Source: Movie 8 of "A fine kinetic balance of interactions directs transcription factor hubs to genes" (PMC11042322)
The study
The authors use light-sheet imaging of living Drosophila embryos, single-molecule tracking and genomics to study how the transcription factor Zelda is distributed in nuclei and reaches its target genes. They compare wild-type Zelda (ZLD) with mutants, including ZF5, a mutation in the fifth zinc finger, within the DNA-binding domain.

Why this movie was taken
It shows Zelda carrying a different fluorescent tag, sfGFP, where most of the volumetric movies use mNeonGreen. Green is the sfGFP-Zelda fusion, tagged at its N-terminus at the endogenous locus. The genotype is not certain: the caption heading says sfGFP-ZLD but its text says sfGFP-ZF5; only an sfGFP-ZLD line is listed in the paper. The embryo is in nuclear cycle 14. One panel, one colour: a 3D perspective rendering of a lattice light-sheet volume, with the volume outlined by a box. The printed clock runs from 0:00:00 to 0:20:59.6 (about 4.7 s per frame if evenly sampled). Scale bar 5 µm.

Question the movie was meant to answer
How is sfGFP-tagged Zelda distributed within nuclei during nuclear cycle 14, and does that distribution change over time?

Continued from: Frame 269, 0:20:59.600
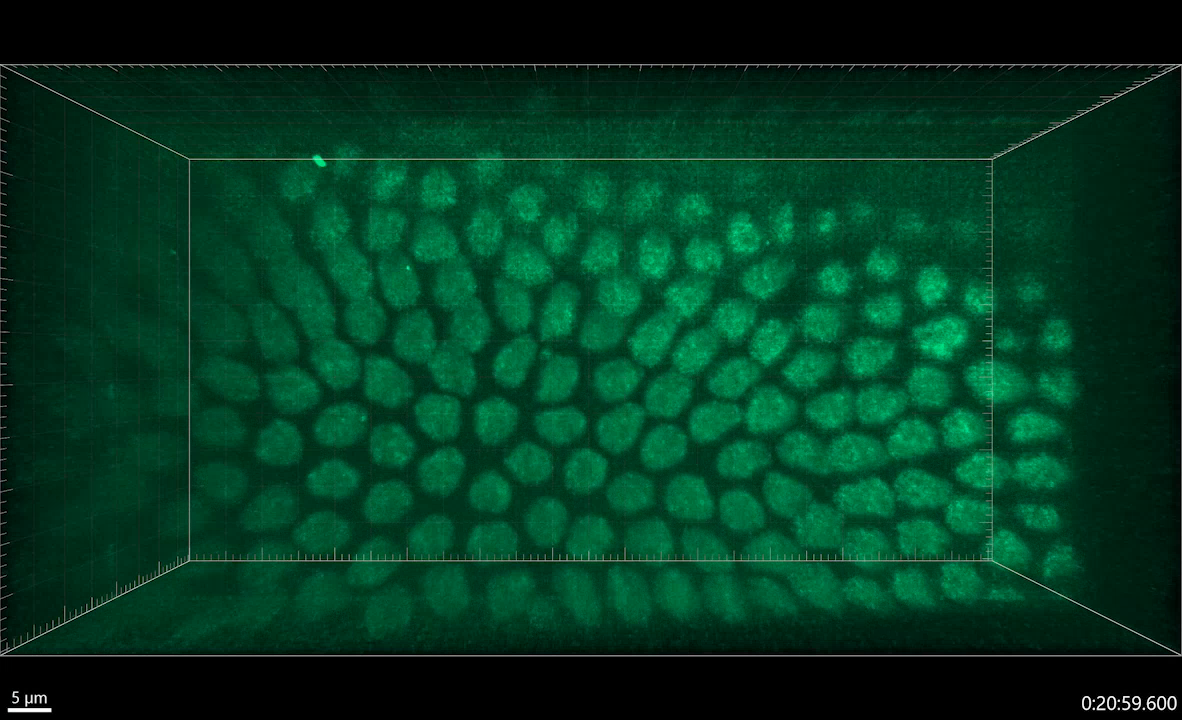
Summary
In cycle 14 the Drosophila embryo holds its surface nuclei in a long interphase while it activates its genome and begins cellularizing. Nuclear import keeps the pioneer factor Zelda in these nuclei, where in other work it binds DNA for seconds and forms short-lived hubs [PMC6307861]. Here sfGFP-Zelda stays nuclear from 0:00 to 20:59.6, and no nucleus visibly divides. Within nuclei it forms a broad pool with small, changing puncta. Broad mottling is strongest at the start, softest at about 5 min and partly recovers. The nuclear signal falls by about 40% over the movie, with no gain in the cytoplasm.

The layer itself changes more. Nuclei first converge, then most move several µm away from the crowded end, probably by cortical flow plus some embryo drift. Off-centre nuclei turn from round to oval, pointing outward from the middle of the field, while central ones narrow by nearly a fifth; this is probably apical–basal lengthening seen from different angles. A small central nucleus, present from the start, shrinks, condenses and disappears by about 8 min, possibly by expulsion into the yolk.

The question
The movie answers this partly. Zelda is nuclear and uneven, with many fine puncta over a broad pool and no single dominant focus; 0:00 shows this best, and 10:39 shows distinct puncta in several nuclei. Puncta persist to 20:59.6 without steady coarsening or dispersal. Within a nucleus, most of the pattern differs from one volume to the next, but some similarity remains above chance after about 1.5 min, although fixed rendering artefacts could add to it. The early softening could be real redistribution after nuclei re-form, or image encoding, bleaching and focus. The dimming could be bleaching, dilution in larger nuclei or loss of Zelda. Individual puncta cannot be followed reliably, so hub lifetime and chromatin binding remain untested. In the study's other nc14 recordings both mNeonGreen-ZLD and mNeonGreen-ZF5 nuclei carry puncta, so texture here cannot establish whether this is wild-type Zelda or ZF5.

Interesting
First, the small central nucleus loses about a third of its area by 5 min while keeping its Zelda, becomes compact and bright near 7 min and is gone by 8 min. Its disappearance is clear, but sinking into the yolk is only moderately likely. Isolated nuclei are lost this way in other embryos [PMC13197460]. Histone and centrosome markers with deeper imaging would separate sinking from degradation or Zelda loss.

Second, two enlarged Zelda-rich bodies lie near the crowded end. The outer one, about twice normal area at 0:00, comes apart into a large and a small nucleus by about 12 min, so overlap explains at least part of it. The inner, brighter one is notched by the end and could still be polyploid; my confidence is low. Single optical sections, a nuclear-envelope marker and DNA content would decide.

Third, nuclear shape changes in a coordinated way: few nuclei are clearly oval at 0:00 and more than half by the end, with their long axes far better aligned outward than chance. Apical–basal lengthening is the likeliest cause, while the angular corners and brief dents of central nuclei suggest added cytoskeletal pushing. Side views with lamin, microtubule and membrane markers, then acute microtubule depolymerization, would test both and show whether deformation alters Zelda puncta.

